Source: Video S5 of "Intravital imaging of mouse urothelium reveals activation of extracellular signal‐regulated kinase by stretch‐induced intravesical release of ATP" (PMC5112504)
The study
The authors image a FRET biosensor for the kinase ERK in the bladder wall of living mice and in cultured human urothelial cells, and test how physical stimuli that accompany bladder filling relate to ERK activity.

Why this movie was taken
It is the culture experiment with mechanical stretch. TRT-HU1 cells (hTERT-immortalized human urothelial cells) expressing the ERK biosensor were grown to confluence on a fibronectin-coated elastic silicone chamber, starved 2–3 h, and filmed on an inverted fluorescence microscope (20× objective). A manual device applies 50% uniaxial stretch. Colour shows the FRET/CFP ratio, scaled 0.7–1.7: cold colours (blue) mean low ERK activity, warm colours (red) high; brightness shows CFP intensity. Clock is h:min:s, from -00:15:00 to 00:45:42, about 3 min per frame over 21 frames. Stretch presumably starts at time 0; the paper describes a 30-min stretch, but no label marks its start or end. The paper does not say whether the nuclear or cytoplasmic biosensor was used here. Scale bar 100 µm.

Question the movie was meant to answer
Does ERK activity in these cells differ before and after stretch is applied, and if so when and in which cells?

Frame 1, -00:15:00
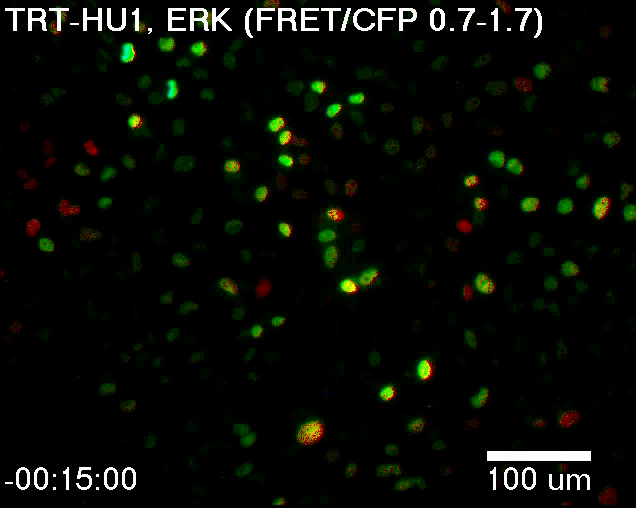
These human urothelial cells form a confluent sheet gripping fibronectin on elastic silicone, so pulling the membrane should strain them through their adhesions and cell-cell junctions. Each cell's biosensor is an ERK substrate: when ERK phosphorylates it, the molecule folds and FRET rises, and when phosphatases remove the phosphate, FRET falls. The ratio therefore reports the current balance between kinase and phosphatase. In other epithelia, stretch can raise ERK activity through integrins, calcium entry or release of EGF-receptor ligands; here the question is whether 50% uniaxial stretch shifts that balance, and in which cells.

Before stretch, ERK activity is uneven rather than uniformly off, despite 2–3 h of starvation. Most cells sit at an intermediate ratio, a scattered minority are high, singly or in small clusters, and a couple are distinctly lower. Residual autocrine growth-factor signalling probably sustains the active cells, though one frame cannot separate brief pulses from stable differences. Signal fills compact ovals about 15 µm long, with dark space between them although the sheet is confluent, which suggests a nuclear sensor. Brightness reflects how much sensor each cell expresses, not ERK activity, and the high-ratio rim on the same side of many nuclei is probably channel misalignment.

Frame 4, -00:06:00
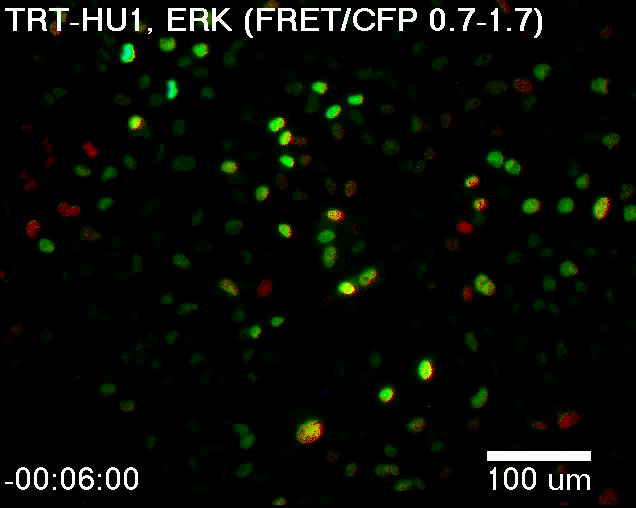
ERK activity holds close to steady before stretch, with each cell keeping roughly its own set point. Over these nine minutes, the same scattered nuclei stay high, the same two stay low, and the majority remain intermediate. About a fifth of tracked cells drift slightly lower while none drifts up by as much; such a one-sided drift is more than random jitter and may mean that activity is still settling after starvation and handling, though slow bleaching could do the same. No wave passes between neighbours, and nuclear spacing is essentially unchanged, as expected for an unstrained sheet.

This weakens the idea of brief pulses. In human mammary epithelial cells at low EGF, ERK bursts last 20–30 min and are separated by 1–4 h (PMC6387119), so with this many cells a few should have switched on or off. Stable differences in receptor level, autocrine ligand or phosphatase activity are more likely, although slow pulses remain possible. Many high-ratio nuclei are dim, so background may inflate some ratios, but equally dim neighbours read intermediate. Steady baselines let each cell serve as its own control for stretch.

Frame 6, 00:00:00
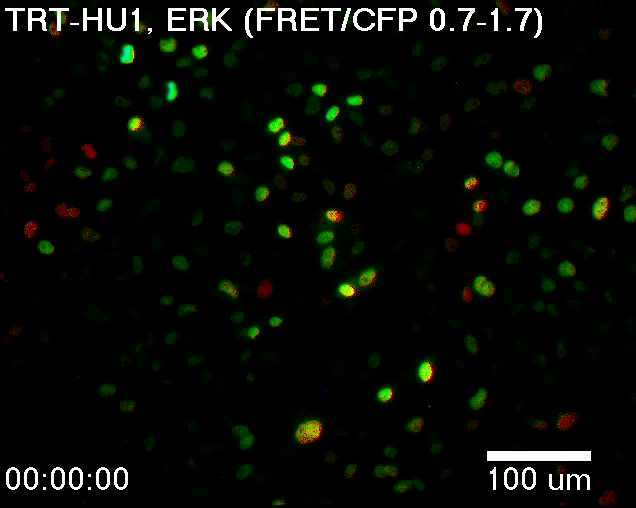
The sheet is still at its unstretched baseline at time zero, and no cell has switched its ERK activity on or off. The same scattered nuclei remain high, the same two remain low, and the majority stay intermediate. The slow downward drift has almost stopped: over the whole fifteen minutes about a third of tracked cells have slipped slightly, by roughly 0.03 to 0.1 on the displayed ratio scale, and very few have risen. The baseline against which stretch must be judged therefore sags gently and does not climb.

The nuclei keep their shapes and mutual spacing, moving together by only a micron or two. If 50% strain were being carried through adhesions into this sheet, neighbouring nuclei should lie up to half again as far apart along the pull axis. The cells had therefore probably not been stretched when this image was taken, so its ratios say nothing yet about their response to strain.

Fifteen minutes without clear switching further favours stable cell-to-cell differences in the balance between ERK and phosphatases, though slower pulses remain possible. Any later rise shared by many intermediate cells would stand out against this baseline.

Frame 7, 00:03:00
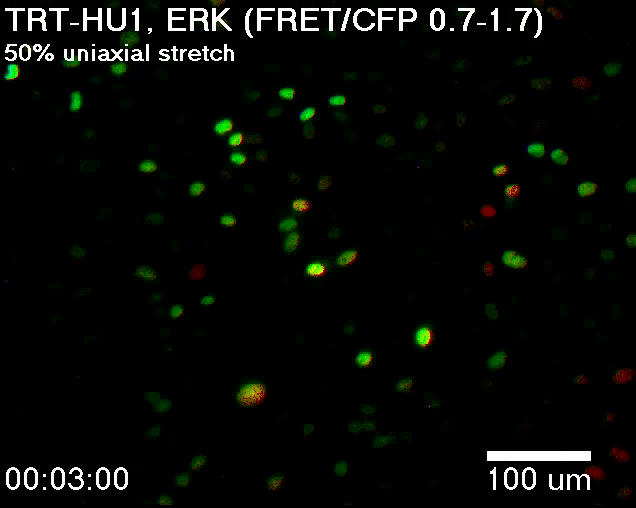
The urothelial sheet has now been pulled: neighbouring nuclei lie about 45% farther apart along the pull axis and roughly 13% closer across it, close to the nominal 50% stretch plus sideways narrowing. Because the trackable cells moved as one map, their adhesions evidently carried the strain. The nuclei themselves widen only about 5% along that axis, so the softer cytoplasm and junctions probably take most of the deformation.

ERK activity shows no shared rise; if anything, the sheet reads slightly lower. Nearly half of the tracked cells drop by a small amount and very few go up, while recognizable high-ratio cells stay high. A brief dip in ERK is possible, but the nuclei also dim in this image, so thinning or refocusing after the pull could produce it. The low cell still well inside the field moves the other way, toward intermediate, by an equally small step. High-ratio nuclei at the lower right corner were mostly drawn in from outside the field rather than newly activated.

The cells have been strained for at most three minutes, so slower ERK activation through receptor ligands remains possible, but an immediate, sheet-wide surge looks unlikely.

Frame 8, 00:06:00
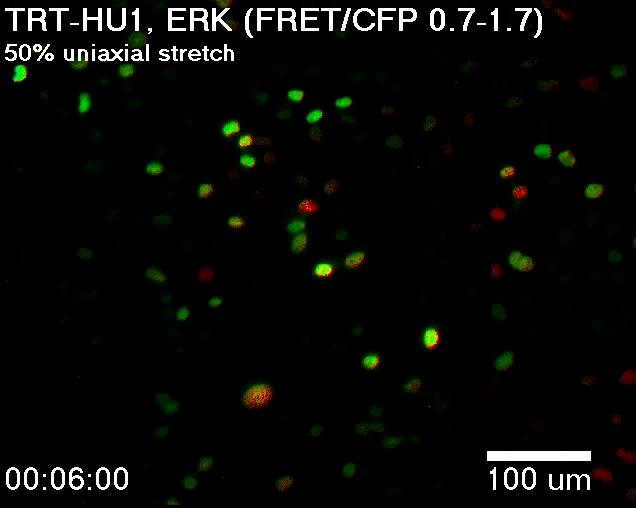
ERK activity is starting to turn upward in the stretched cells, but so far in only a few does it clearly pass the level held before the pull. Nearly half of the tracked cells read higher than three minutes ago and none falls appreciably, yet for most this only makes up the small dip seen just after stretch. The exceptions are the first convincing responders: the central nucleus that was moderately high has become strongly high across its whole body, as has one of a pair near the right side, and the large nucleus lower in the field moves above its earlier level. Several dim cells creep up too. Others barely change, even beside responders, so the onset is mosaic, with no wave spreading between neighbours. Cells already near the top of the scale could not show a further rise.

The sheet has drifted about 8 µm as a unit with its spacing preserved, so the strain is being held. A delay of minutes would fit signalling through integrins, calcium or EGF-receptor ligands, plus the time for ERK to enter the nucleus if the sensor is nuclear. Because part of the step may be recovery from a dip or a focus change, whether it is a true activation needs later frames.

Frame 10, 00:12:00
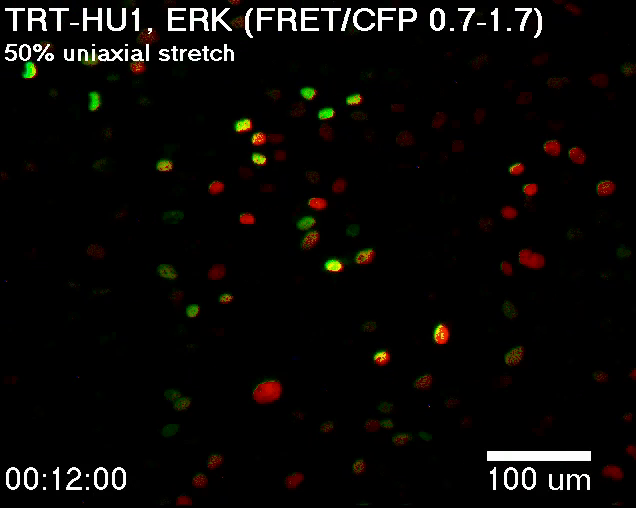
Stretch is now followed by strong ERK activation across much of the urothelial sheet. The main jump falls between six and nine minutes, when about half of the tracked cells rise sharply together, and it is still growing at twelve, when roughly seven in ten stand clearly above their own unstretched level. The large lower nucleus and the touching pair on the right reach the top of the displayed range by nine minutes and stay there, while the group above that pair completes its rise by twelve. Many dim cells rise too. These shifts fill whole nuclei, so alignment error from the sheet's roughly 10 µm drift cannot explain them; nuclear spacing shows the strain is still held.

The nucleus just below the central strong responder barely changes, and several cells in the upper group rise only modestly. Neighbours under similar strain therefore probably differ in receptors, adhesion or phosphatase activity. Scattered, overlapping rises without a travelling front favour local sensing or rapidly shared ligand over cell-to-cell relay. Fluid disturbance during pulling could also contribute: rinsing alone makes TRT-HU1 cells release ATP (PMC4149561).

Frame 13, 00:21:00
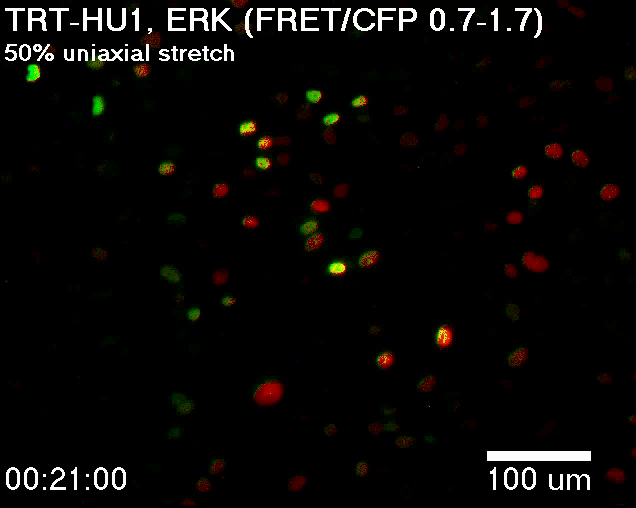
ERK activity has settled into a raised plateau rather than a brief pulse. From 12 to 21 minutes, the large lower nucleus, the touching pair, the group above it and the central strong responder all stay at or near the top of the display, where the ceiling could hide a partial decline. Cells that peak below that ceiling are more telling: they crest at about 15 minutes and by 18 to 21 minutes are back near their 12-minute level. The nuclei are dimmer at 15 minutes, so focus may exaggerate the crest, but recruitment has clearly stopped for most cells. Nuclear spacing is unchanged, so the strain is still held, and continuing tension or lingering ligand probably keeps ERK phosphorylation ahead of the phosphatases.

The nucleus just below the central responder, earlier nearly unresponsive, keeps climbing slowly through this period, so it may simply be slow. The smaller bright nucleus above and to the right of the large lower one also ends higher than it was at 12 minutes. Much of the upper group remains intermediate, and a few cells on the left have begun to fall back, leaving lasting differences in response between cells.

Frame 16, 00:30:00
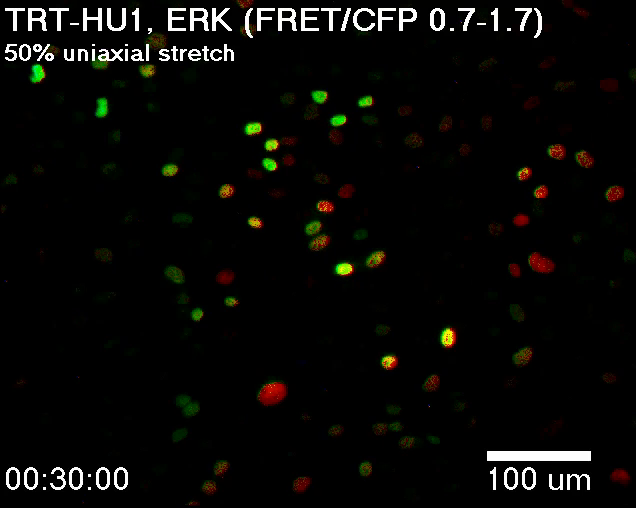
ERK activity is now falling back in many cells although the stretch is still held, since spacing between distant nuclei is unchanged. The central responder, solidly high at 21 minutes, is now mottled with intermediate signal; the two nuclei beside it toward the left and much of the upper group drop further, and the group above the touching pair eases slightly. In the pair below centre the dimmer cell falls, while the brighter one, which had hardly responded, hardly changes. The fall begins faintly by 24 minutes, comes mostly by 27, then slows, and no tracked cell rises appreciably. By 30 minutes the typical cell has lost about half of its stretch-evoked rise.

Phosphatases are therefore probably overtaking ERK through induced feedback, receptor desensitization, ligand loss or relaxation of tension within the cells. Many nuclei also brighten at the main step, so a focus change may exaggerate its size and synchrony, but it cannot be the whole cause: ratios at 30 minutes are lower than at 18 minutes, when the nuclei were equally bright. The decline is uneven: the large lower nucleus, the touching pair and several dim cells remain near the top, where the ceiling could mask a loss. The earlier plateau now looks temporary for many cells, with partial adaptation rather than full shutdown.

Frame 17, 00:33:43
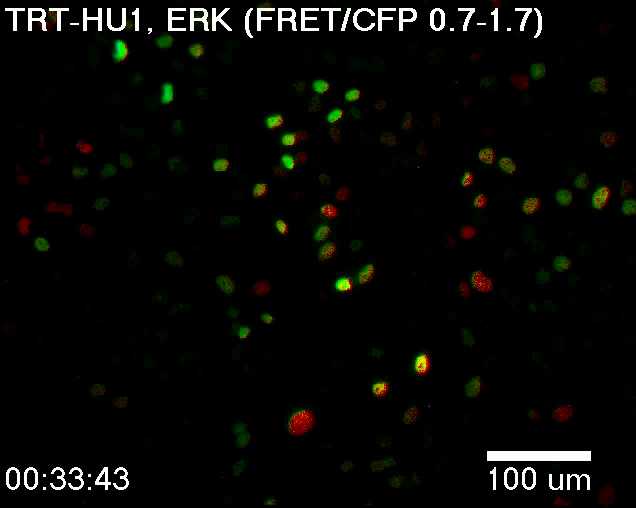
The stretch has been released and the urothelial sheet has recoiled. Tracked nuclei lie about 30% closer along the former pull axis and roughly 14% farther apart across it, which returns their spacing to within about 1% of the unstretched sheet, and the stretch caption is gone. Because the same cells return as one ordered map, the adhesions evidently survived the strain and the sheet behaved largely elastically.

ERK activity continues to fall, now in cells that had held out. The touching pair changes from solidly high to mottled, the group above it shifts toward intermediate, and several dim cells low in the field drop too. The large lower nucleus and some dim cells stay high. Phosphatases may be gaining because tension-driven input has stopped, but the decline began before release, so adaptation could account for part of it, and refocusing after recoil could exaggerate the step. High-ratio cells near the left edge came back into the field with recoil, so they are not evidence of new activation.

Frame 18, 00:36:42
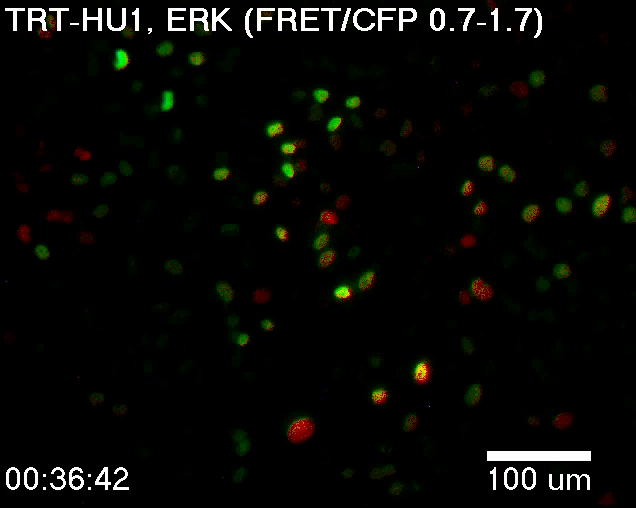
ERK activity has paused in its decline: three minutes after the recoil image, most urothelial cells hold the ratios they had just reached. The touching pair stays mottled, the large lower nucleus and several dim cells remain high, and the upper group stays intermediate. The central responder looks slightly higher and a few upper nuclei show a little more high-ratio signal, but these shifts are no larger than edge and focus jitter. Nuclear spacing is unchanged while the sheet drifts about 7 µm as a unit, so the recoil is essentially complete.

Release moves the cells and medium too, yet no second shared rise has begun between three and seven minutes after it. This is still early, because after the pull the clear rise came only between six and nine minutes, so the image does not yet test whether fluid disturbance alone can activate these cells. The lack of further fall also means that losing tension has not quickly shut ERK off; lingering ligand or slow dephosphorylation probably sustains the remaining activity, and refocusing may explain part of the previous drop.

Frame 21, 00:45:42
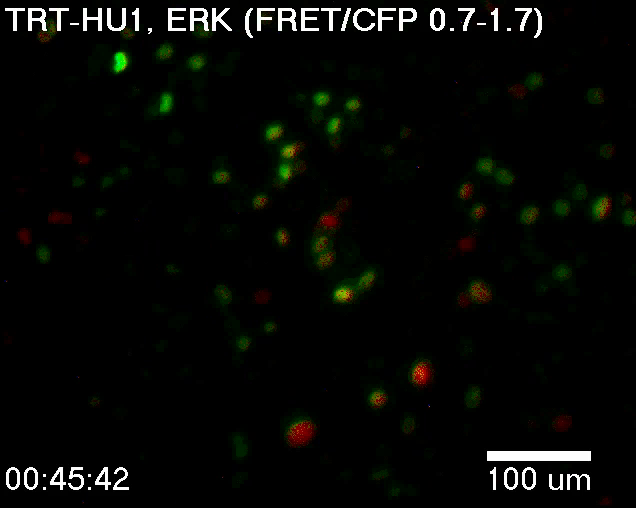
ERK activity keeps easing down in about half of the tracked cells after release, without collapsing. The touching pair loses more high-ratio signal, and the group above it and several cells to its right move back toward intermediate, gradually over the nine minutes. The typical cell is now close to its unstretched level, though about a fifth remain clearly above it, including the central responder and the large lower nucleus. One bright nucleus near the large lower one moves the other way, becoming largely high-ratio by 42 minutes. It alone changes that much, and its high-ratio side spreads as the nucleus blurs and dims, so slipping focus may explain it. Focus loss also accounts for dim cells fading from view.

Spacing stays relaxed, so the remaining activity no longer depends on imposed strain; lingering ligand or weak phosphatase activity probably sustains it, and some of these cells were high before stretch. No second shared rise has followed release for at least twelve minutes, which modestly weakens fluid disturbance as the trigger, although the cells may be desensitized. Overall, ERK turned upward in a few cells by six minutes, jumped in many by nine, stayed raised to about 21, then lost about half of that rise before release. The timing supports a stretch response, but there is no sham-handled sheet here to exclude handling.

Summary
These urothelial cells grip elastic silicone through fibronectin, so pulling the membrane strains the whole sheet. Their biosensor reports the balance between ERK phosphorylating it and phosphatases reversing that. From -15 to 0 min, ERK activity was uneven but nearly steady, drifting slightly down in about a third of cells: most were intermediate, with a scattered minority high. By 3 min neighbouring nuclei lay about 45% farther apart, yet ERK showed no shared rise and read slightly lower. A few cells clearly rose by 6 min, about half jumped between 6 and 9 min, and activity was widespread by 12 min, crested near 15 and stayed raised to about 21. It then declined, mostly by 27 min, while strain was still held; the typical cell lost about half its rise before release, probably through feedback, ligand loss or relaxation of tension within cells. By 33:43 the sheet had recoiled almost completely. ERK fell further in some cells, paused, then eased unevenly to 45:42, leaving several cells high. The minutes-long delay fits integrin, calcium or EGF-receptor signalling (Piezo1 links stretch to EGF receptor and ERK in other cells, PMC10530101), but the movie does not identify the pathway.

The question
Yes: ERK activity differs before and after stretch, in many cells but not all. Tracked nuclei serve as their own controls. They are nearly steady from -15 to 0 min, not raised at 3 min, mostly just back at baseline at 6 min, and strongly raised from 9 to 21 min; about seven in ten are clearly above baseline at 12 min. The large lower nucleus, the touching pair and the group above it respond most clearly; several upper and left-hand cells respond weakly, and some cells were already high. Activity partly declines from about 24 to 27 min, before release, and the typical cell ends near baseline. The movie answers when and where clearly, but cause only partly: there is no sham-handled sheet, rinsing alone makes TRT-HU1 cells release ATP (PMC4149561), ratios saturate, focus shifts, and only one field is shown.

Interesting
1. Neighbours under similar strain respond differently: at 12 min the nucleus just below the central responder is still intermediate, and it climbs only slowly afterwards. Cells may differ in receptors, adhesion or phosphatases. The mosaic is clear, its cause is not; sensor brightness hardly predicts the response, but uneven focus could contribute. Repeated stretch of the same cells, a phosphorylation-dead sensor and phospho-ERK staining would test this.

2. ERK declines while strain is held, and recoil brings no second shared rise for at least twelve minutes. The cells may adapt to sustained strain or respond only to loading. Confidence in the decline is fairly high, because ratios at 30 min are lower than at 18 min with nuclei equally bright, although refocusing may exaggerate its main step; desensitization could hide a release response. Longer holds, varied release times, and sham-handled or phosphatase-inhibited sheets would separate these.

3. Nuclei widen only about 5% along the pull while their spacing grows about 45%, suggesting that softer cytoplasm and junctions take most of the strain. Confidence is fairly high if the signal is nuclear, which its compact ovals suggest. Labelling nuclei and membranes, then softening the lamina, would test whether nuclear strain matters for ERK.

